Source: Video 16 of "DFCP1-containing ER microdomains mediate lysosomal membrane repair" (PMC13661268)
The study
The authors damage lysosomes in cultured human cells, mainly with the compound LLOMe, and test whether DFCP1, an ATPase with an ER-targeting domain and two PI3P-binding FYVE domains, takes part in the response, and which signals control it.

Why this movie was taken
It belongs to the tests of calcium signalling. Thapsigargin blocks the ER calcium pump and raises cytosolic calcium. U2OS cells expressing fluorescently tagged full-length DFCP1 (probably mNeonGreen-DFCP1 in DFCP1-knockout cells) were pre-treated with 1.5 µM thapsigargin for 30 min and/or given LLOMe (250 µM elsewhere in the paper). The only marker is DFCP1, shown in inverted grey, so darker means more signal. Two fields are side by side; which treatment each shows is not clear from the first and last frames, and additions may be labelled during the movie. The left panel is black in the last frame. Images every 20 s for 30 min on a DeltaVision OMX V4; clock 00:00 to 30:00, apparently min:s. Scale bar 5 µm.

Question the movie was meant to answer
How does the distribution of DFCP1 behave over time with thapsigargin and/or LLOMe, and does thapsigargin pre-treatment alter any response to LLOMe?

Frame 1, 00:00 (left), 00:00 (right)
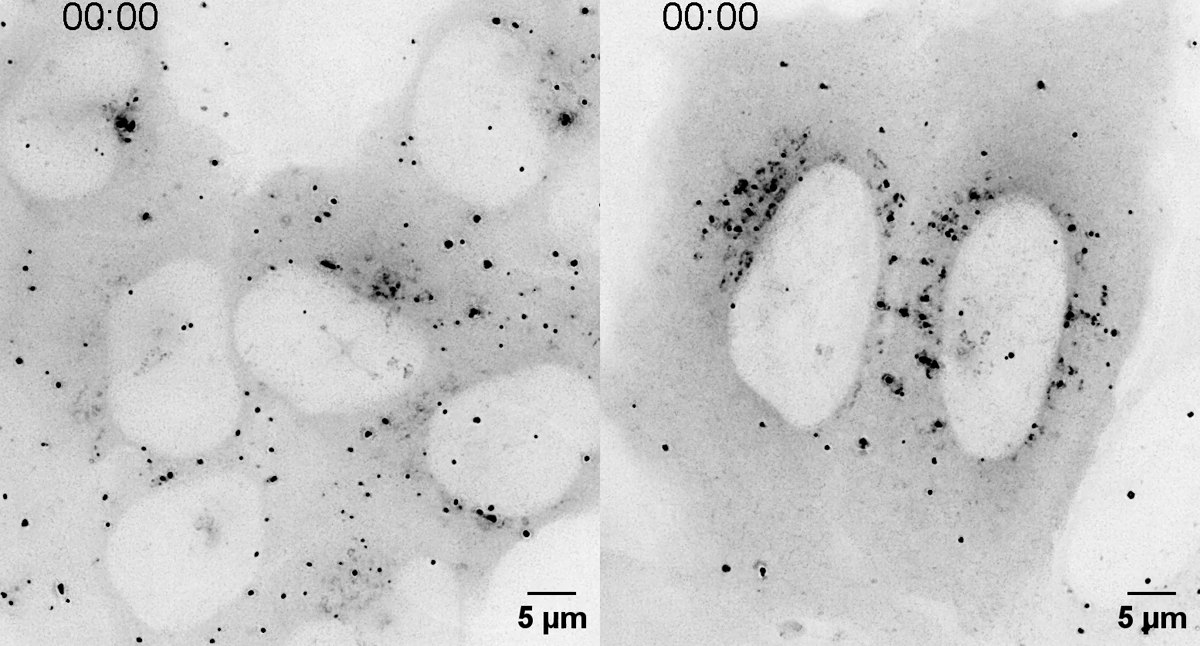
These U2OS cells carry tagged DFCP1, a protein that can sit on ER membrane through its ER-targeting domain and bind PI3P through two FYVE domains. In other work, starvation draws DFCP1 to PI3P-rich ER sites called omegasomes, where autophagosomes form (PMC10329651), and it also coats lipid droplets (PMC9881219). LLOMe enters lysosomes, where cathepsin C converts it into membrane-disrupting polymers. The resulting leak releases calcium and protons and triggers repair or lysophagy. Thapsigargin blocks SERCA, so ER calcium leaks into the cytosol without being pumped back. The experiment asks whether that calcium change moves DFCP1 by itself or alters its response to lysosomal damage.

At time zero DFCP1 is already divided between a diffuse cytoplasmic pool, largely excluded from the nuclei, and discrete puncta. In the left field, cells hold scattered, compact round spots and a few small juxtanuclear clusters, perhaps Golgi-associated. In the right field, DFCP1 is concentrated in many irregular, clumped structures, a few with pale centres, crowded around two nuclei. These could be endolysosomes, omegasomes or droplet clusters; DFCP1 alone cannot identify them. Both fields hold about two to five times more puncta per area, relative to the diffuse pool, than LLOMe-only fields of the companion recordings before LLOMe. That would fit thapsigargin pre-treatment of both, perhaps with early damage adding to the right-field clumps, but cell-to-cell variation remains possible and the treatments are not yet identified.

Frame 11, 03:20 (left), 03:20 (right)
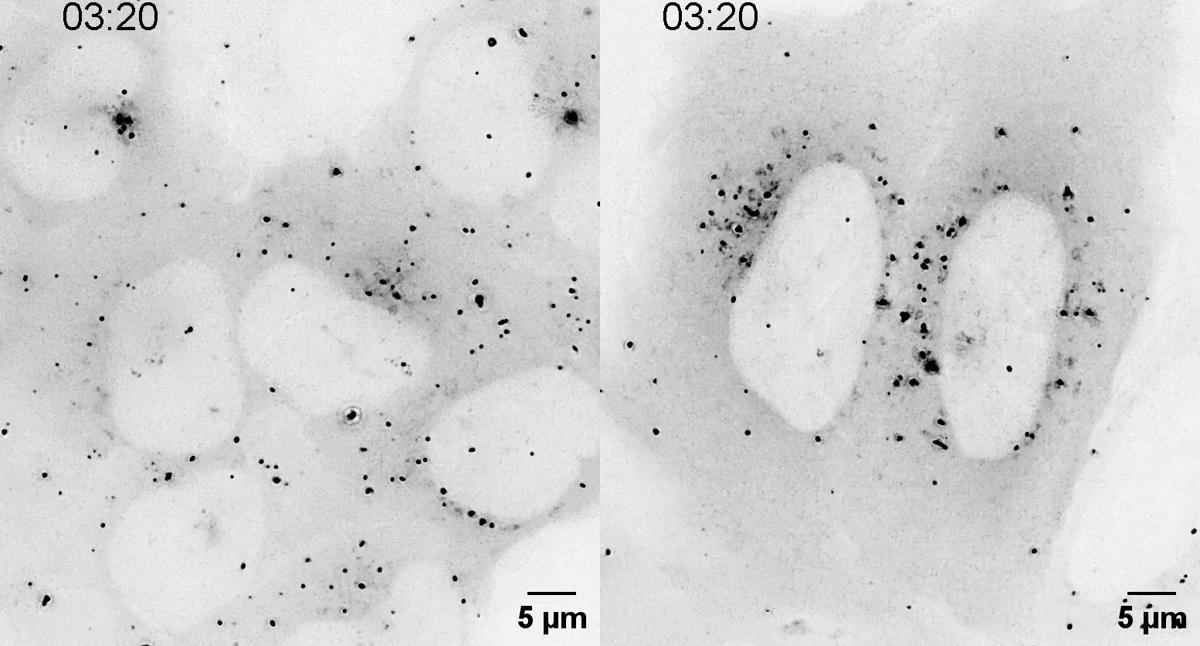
Neither field shows new, widespread recruitment of DFCP1 in the first 3 min 20 s. The cells mostly rearrange the DFCP1-positive structures they already had. In the right field, the dense cluster beside one nucleus gradually loosens, leaving fewer, more separate puncta over a fainter meshwork, while the clumps between the two nuclei shift and regroup but persist. Their steady jostling suggests DFCP1 sits on mobile organelles or on ER touching them, probably moved along microtubules. The thinning could be dispersal, movement out of focus or some DFCP1 release.

In the left field, compact spots change places and the juxtanuclear clusters remain. One bright spot with a surrounding ring appears near the central nucleus, but a single example could be an out-of-focus droplet.

The diffuse pool pales in both fields without a matching gain in puncta, so bleaching is a likelier cause than transfer to membranes. If LLOMe is present in either field, a DFCP1 response is not yet evident; calcium effects cannot be judged without knowing the treatments.

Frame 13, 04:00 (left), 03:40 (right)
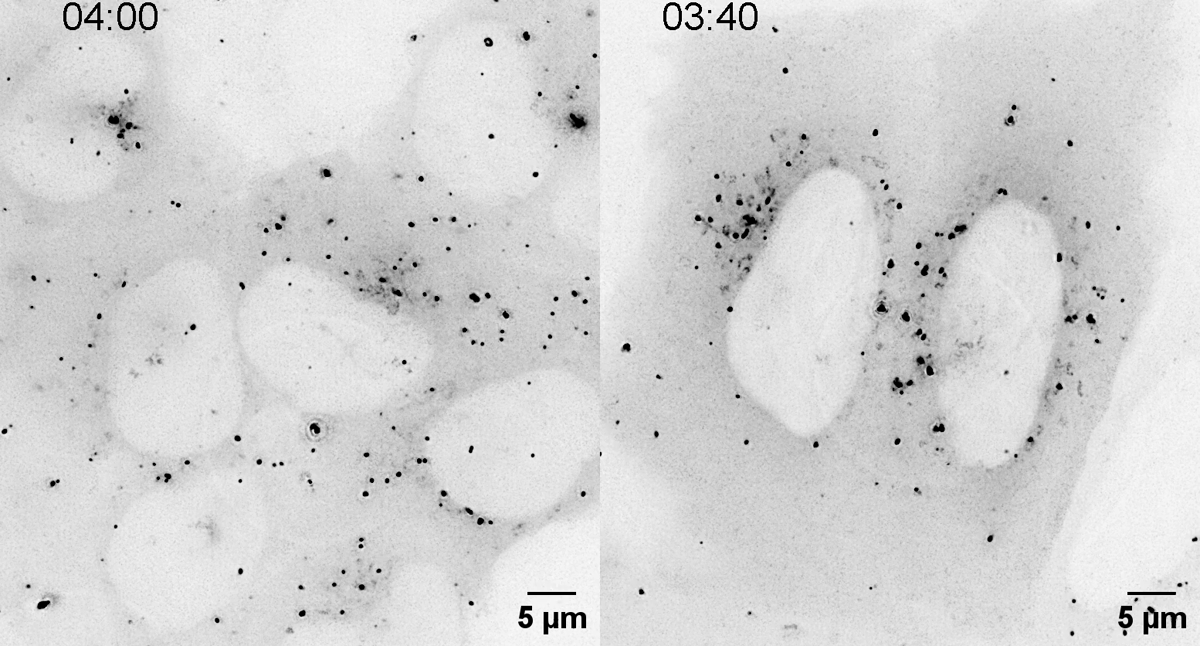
LLOMe has now been added to the cells in the right field, as an on-screen label announces between 03:20 and 03:40, so everything before this was their baseline. The clumped DFCP1 structures there cannot be early LLOMe damage, as I first allowed; thapsigargin pre-treatment or cell-to-cell variation remains possible.

In the first image after addition, DFCP1 shows no obvious new recruitment. The clumps beside and between the two nuclei persist, somewhat regrouped and sparser, and a few faint, curved strands appear near the nuclei. Addition can shift cells and focus, so I would not read these differences as a response. A lag is expected: LLOMe must enter lysosomes and be polymerised by cathepsin C before membranes leak.

In the left field, DFCP1 spots keep moving without net gain; the ringed one travels about 4 µm in 40 s, consistent with organelle transport. That field has had no labelled addition, but whether either received thapsigargin remains unstated.

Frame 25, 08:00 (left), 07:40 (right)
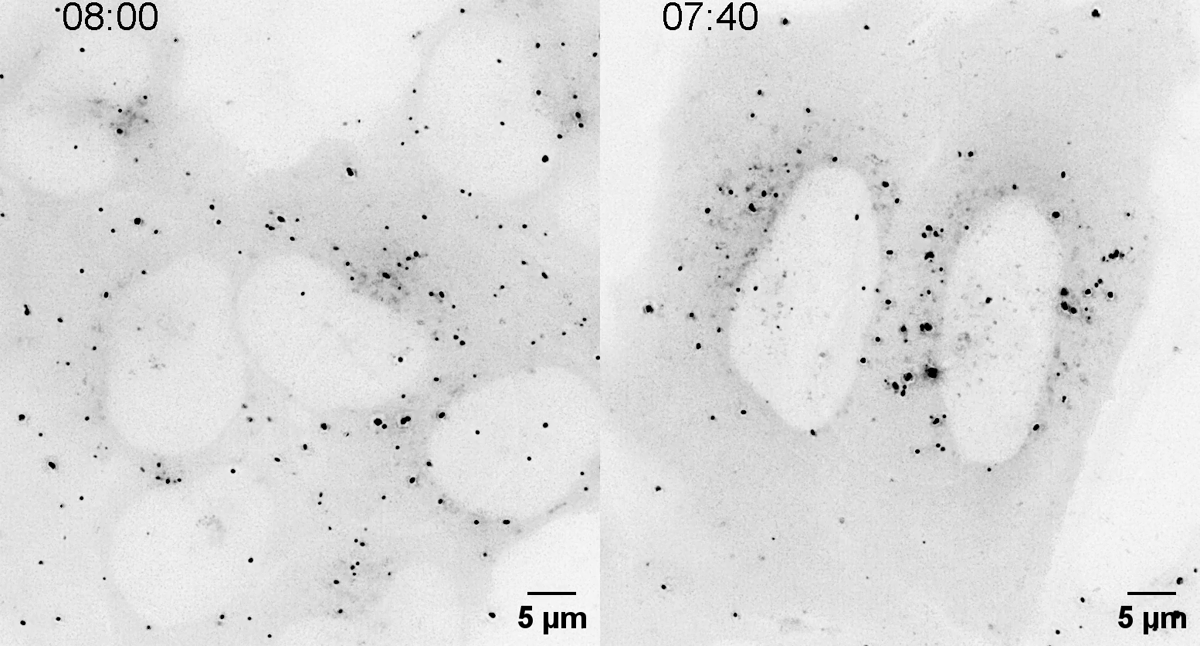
About four minutes after LLOMe, the right-hand cells show no convincing recruitment of DFCP1 yet. Many faint, fine puncta appear over both nuclei between 06:20 and 06:40 and persist to 07:40, but they appear in a single 20 s step, just as the large clump between the nuclei loses its halo and the cells' fine detail sharpens. The focal plane therefore probably moved to puncta already lying in thin cytoplasm above or below the nuclei. The number of strong DFCP1 bodies shows no lasting gain over the interval. A lag of this length is not unexpected: damaged lysosomes must first leak and generate PI3P or draw in DFCP1-bearing ER.

The older, strong DFCP1 structures do not multiply: the cluster beside one nucleus breaks into sparser puncta, while clumps between the nuclei regroup.

In the left field, DFCP1 spots keep moving and a few gather between neighbouring nuclei, while the juxtanuclear clusters fade, with no comparable rise in fine puncta and no labelled addition. An effect of thapsigargin cannot be judged yet.

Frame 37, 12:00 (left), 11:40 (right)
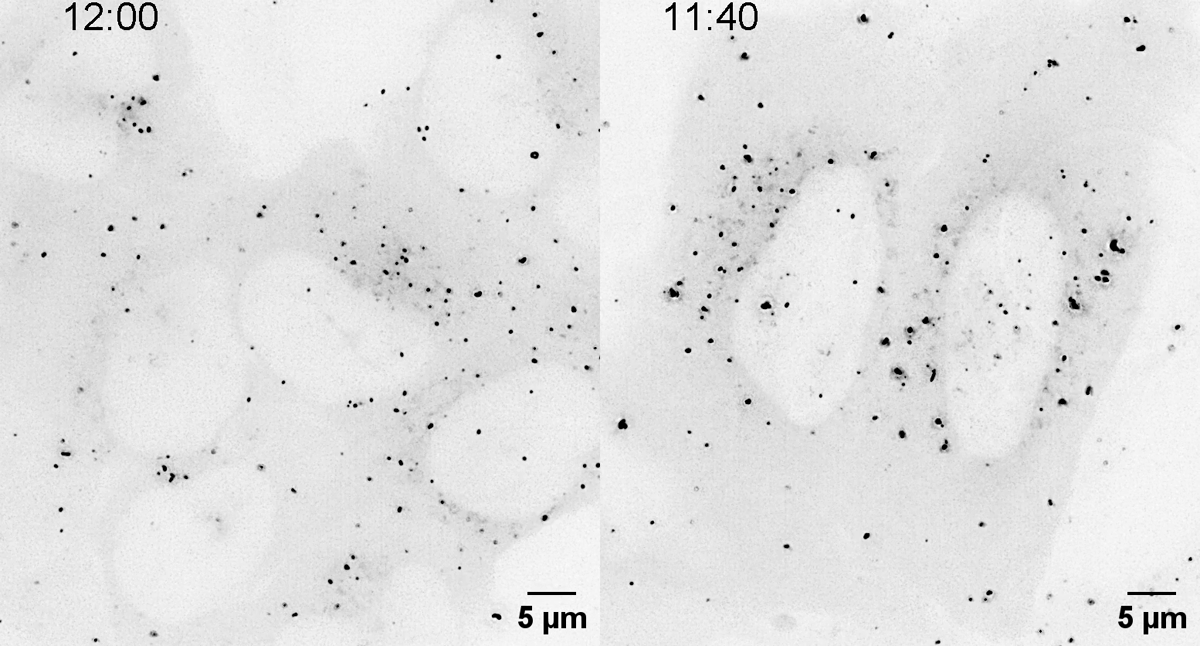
From about seven minutes after LLOMe, the right-hand cells begin to load DFCP1 onto membranes. After drifting down to about 70 at 09:40, strong DFCP1 bodies climb to roughly 110 by 11:40. They increase around the nuclei and also in the outer cytoplasm, from about 8 to more than 20, so moving labelled organelles outward cannot by itself explain the gain. Several of the dots over the right nucleus become strong, separate puncta in the same period. This is the timing and pattern expected if damaged lysosomes make PI3P and recruit DFCP1, or ER carrying it, although entry of bodies from other focal planes may add a little.

The large clump between the nuclei breaks up into separate bodies. It repeatedly puts out a short rod 1 to 2 µm long, at 08:20, around 09:40 to 10:20 and again near 11:40, so some labelled membrane may be elongating. A small spot at the edge of the left nucleus moves over it by 09:40 and becomes lobed by 11:40, which could be loading or clustering.

In the left field, DFCP1 spots keep moving at a nearly constant number and slowly dim, with no labelled addition. The rise is therefore confined to the LLOMe-treated field, though thapsigargin pre-treatment remains unstated.

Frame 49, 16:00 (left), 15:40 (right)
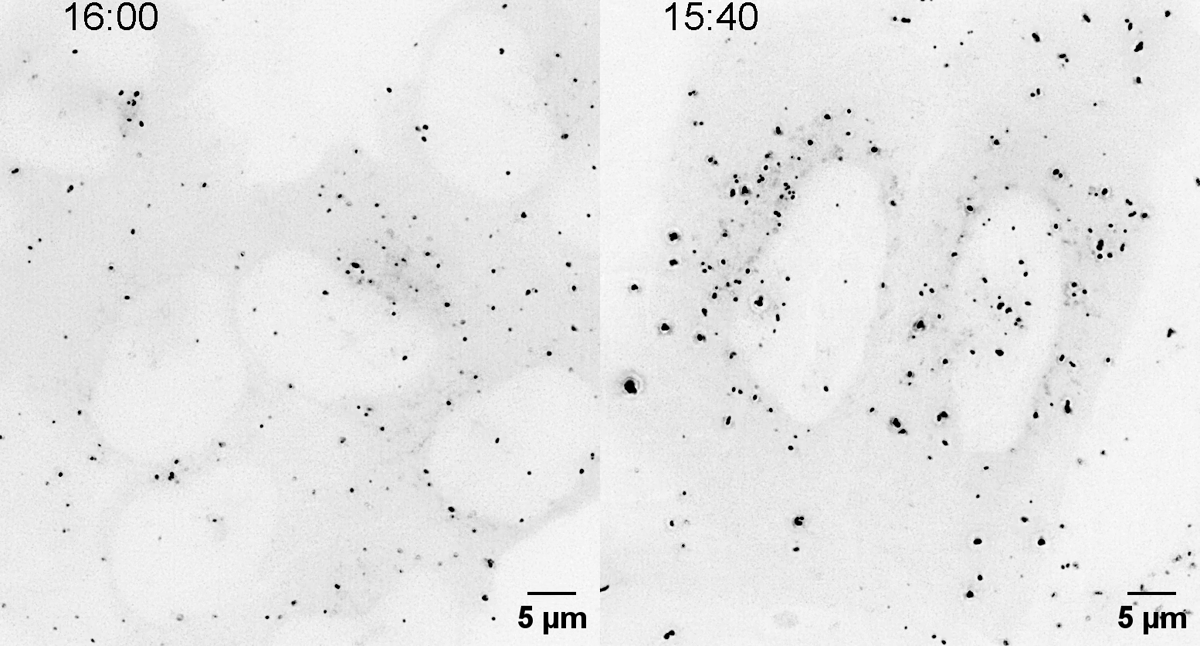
Around twelve minutes after LLOMe, DFCP1 recruitment is well under way in the right-hand cells. Strong, separate bodies rise from about 110 to 150, roughly twice the 09:40 number, and their summed signal grows by about 40%. The gain is seen both around the nuclei and in the outer cytoplasm, where strong bodies reach about 40. Dense puncta build up beside the upper left nucleus, bold dots multiply over the right nucleus, and the older clumps flanking it break into individual spots. New DFCP1 is therefore reaching membranes, probably damaged lysosomes or ER contacting them, while transport of labelled organelles only reshapes the pattern. Haloes around several large bodies show they lie out of focus, so their size is unreliable.

The rise reaches its halfway point at about 13:00, some nine minutes after addition. In companion LLOMe-only fields the same measure takes about six to seven minutes. This could mean a slower response here, but the fading of the clumps present at the start hides early gains, and these are single fields.

In the left field, spots stay small and slowly weaken as the diffuse pool pales, consistent with bleaching. The two fields are diverging, which fits a gradual but substantial LLOMe response.

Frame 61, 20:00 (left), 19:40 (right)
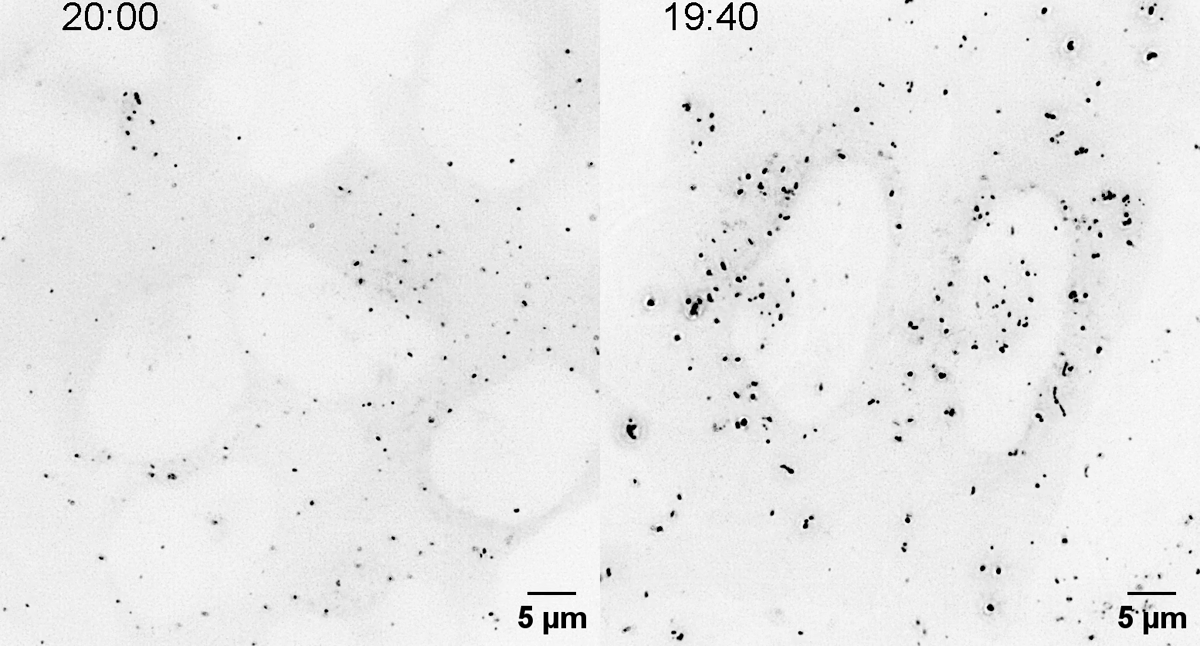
About sixteen minutes after LLOMe, DFCP1 recruitment in the right-hand cells is levelling off, and DFCP1-coated tubules have appeared. Strong bodies increase further, from about 150 to 180 by 19:00, then stop rising. Beside the upper left nucleus, dense groups resolve into individual spots as the fainter meshwork between them thins. Near that cell's margin, several larger bodies draw together, forming a tight cluster by 19:40.

Along the outer side of the right nucleus, DFCP1 marks a straight strand nearly 5 µm long at 17:00, which shortens and thickens over the next images. A second strand grows just below it, reaching about 4 µm at 19:00, and remains a smooth, curved line of about 3.5 µm at 19:40. A moving spot or a row of separate organelles would not stay continuous while growing and bending, so these are probably membrane tubules. In other work, LRRK2 activity on damaged lysosomes drives tubules that move along microtubules (PMC12459091); ER strands are the alternative. A LLOMe-only companion field also shows a DFCP1-positive tubule, so thapsigargin is not needed for it.

In the left field, with no labelled addition, spots stay small and become fainter, and no such tubules form.

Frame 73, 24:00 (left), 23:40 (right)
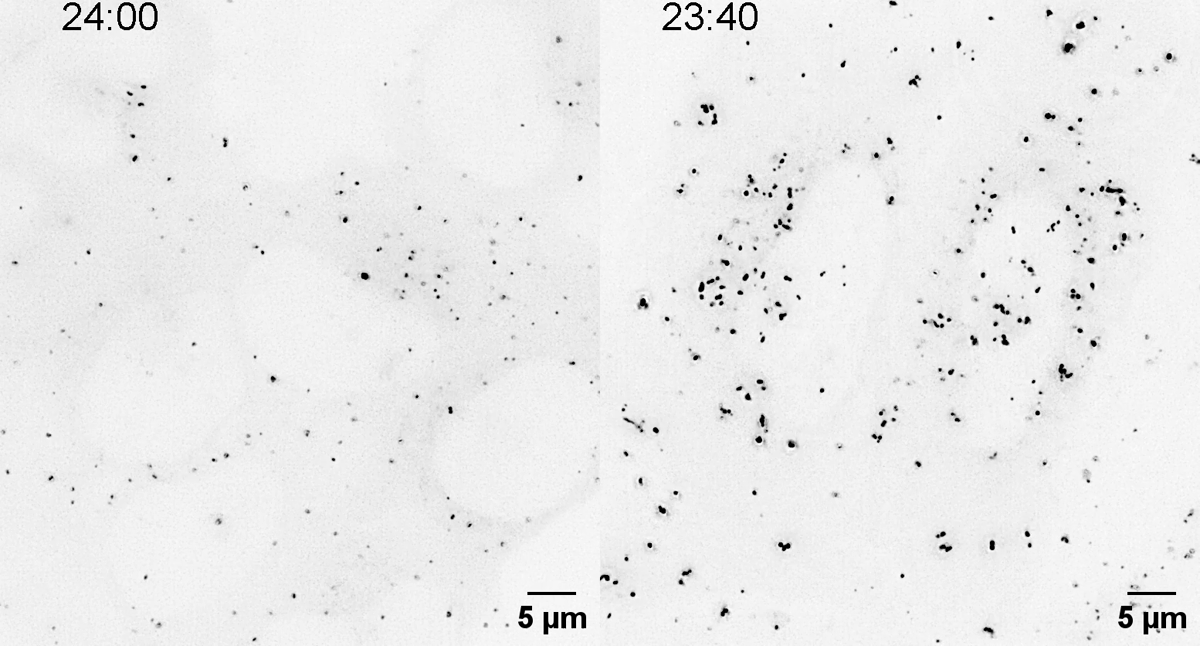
About twenty minutes after LLOMe, the right-hand cells hold a plateau: DFCP1 stays on about 165 to 180 strong, separate bodies, which regroup without a clear gain in number. The tight cluster near the margin of the left cell stays compact until about 22:20, then loosens into a loose group of distinct bodies by 23:40. Below that nucleus, a small group of bodies travels together without visibly merging. DFCP1 therefore probably marks discrete organelles that tether and separate, perhaps through shared microtubules or ER contacts, rather than organelles that fuse. Beside the right nucleus, the curved tubule shortens and is gone as a strand by 20:20, leaving compact bodies, so these tubules are transient.

Lipid droplets can also cluster reversibly. However, in a companion recording, the VPS34 inhibitor SAR405 almost abolishes DFCP1 bodies after LLOMe, so newly formed bodies more probably depend on PI3P than on droplet coating.

In the left field, the spots and diffuse pool continue to pale; one stronger spot near the central nucleus is too isolated to count as recruitment. LLOMe-linked labelling appears sustained on the right, but thapsigargin's contribution is still undefined.

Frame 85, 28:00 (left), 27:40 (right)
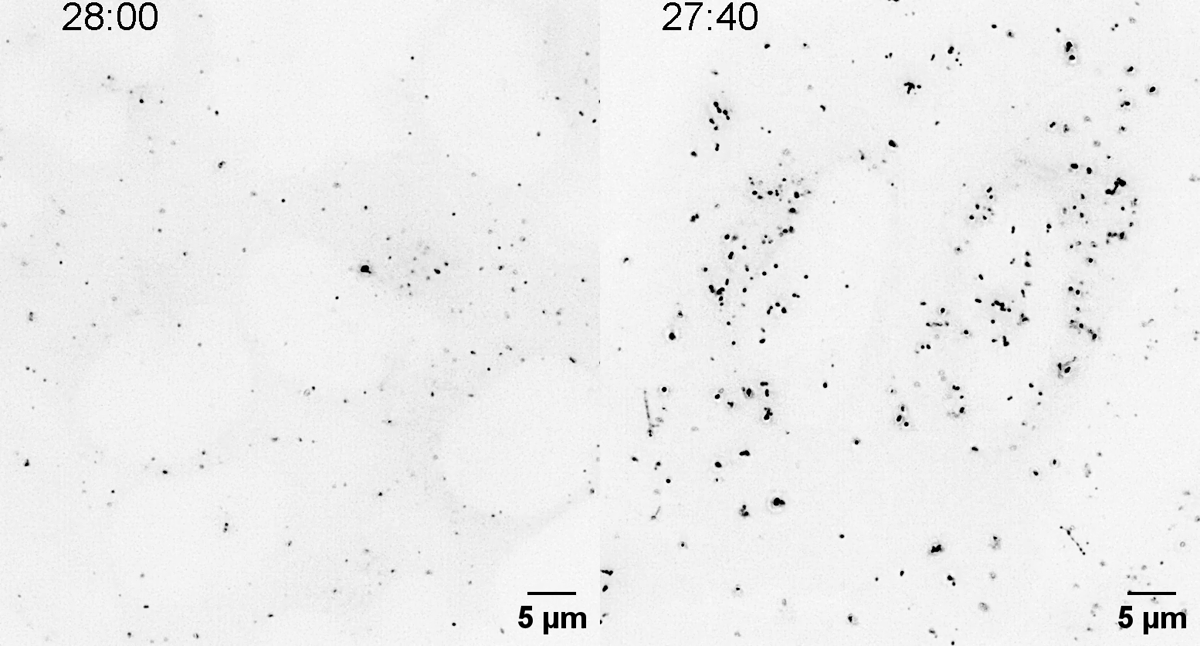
About twenty-four minutes after LLOMe, the right-hand cells hold the DFCP1 plateau: strong bodies remain beside both nuclei and in the outer cytoplasm, with no new wave of them and no wholesale release, although their summed signal has begun to ease. Their arrangement still changes. The once-tight cluster near the left cell's margin spreads further, while the group beneath that nucleus opens and regroups.

Tubules form again. A strand about 2 µm long extends from a body beneath the left nucleus and stays in place through three images, 25:40 to 26:20, before it collapses by 27:00. Near the left cell's margin, a small cluster draws out several short processes at 27:00 to 27:20 and carries a thin, beaded strand of about 5 µm at 27:40. Because they stay attached to bodies across successive images, these are more probably labelled membrane tubules than organelles blurred by movement. They could belong to damaged lysosomes or to ER.

In the left field, DFCP1 spots keep fading, apart from the one strong spot beside the central nucleus, which stays in place. Without identified pre-treatment, thapsigargin's effect remains open.

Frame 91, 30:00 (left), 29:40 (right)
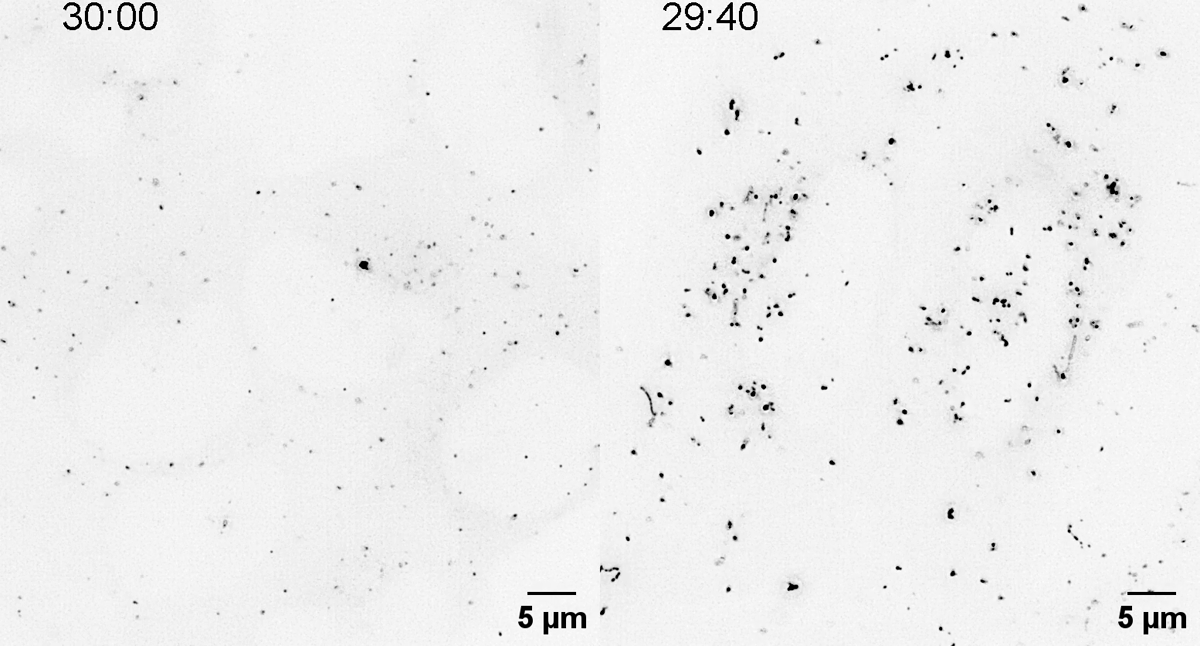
About 26 minutes after LLOMe, DFCP1 in the right-hand cells marks several tubules as well as separate bodies. The strand near the left cell's edge lengthens from a basal cluster to about 7 µm by 28:20, its tip pale and blurred as if still extending, then draws back to about 4.5 µm and bends by 29:40. Extension at up to a few micrometres per 20 s followed by partial retraction suits a membrane tube pulled along a microtubule. Another strand persists beside the right nucleus. A short one, about 3 µm, links two bodies on the outer flank of the left nucleus at 29:20 and is shorter and beaded by 29:40. In other work, opposing motor adaptors extend and retract tubules on damaged lysosomes (PMC12459091); DFCP1 may mark these, or ER tubules, but no lysosomal marker settles it.

Strong bodies keep regrouping without a clear gain, so labelling stays sustained. In the left field, DFCP1 remains in small, faint spots with no comparable tubules. The contrast fits a LLOMe response, but undefined pre-treatment leaves thapsigargin's effect unresolved.

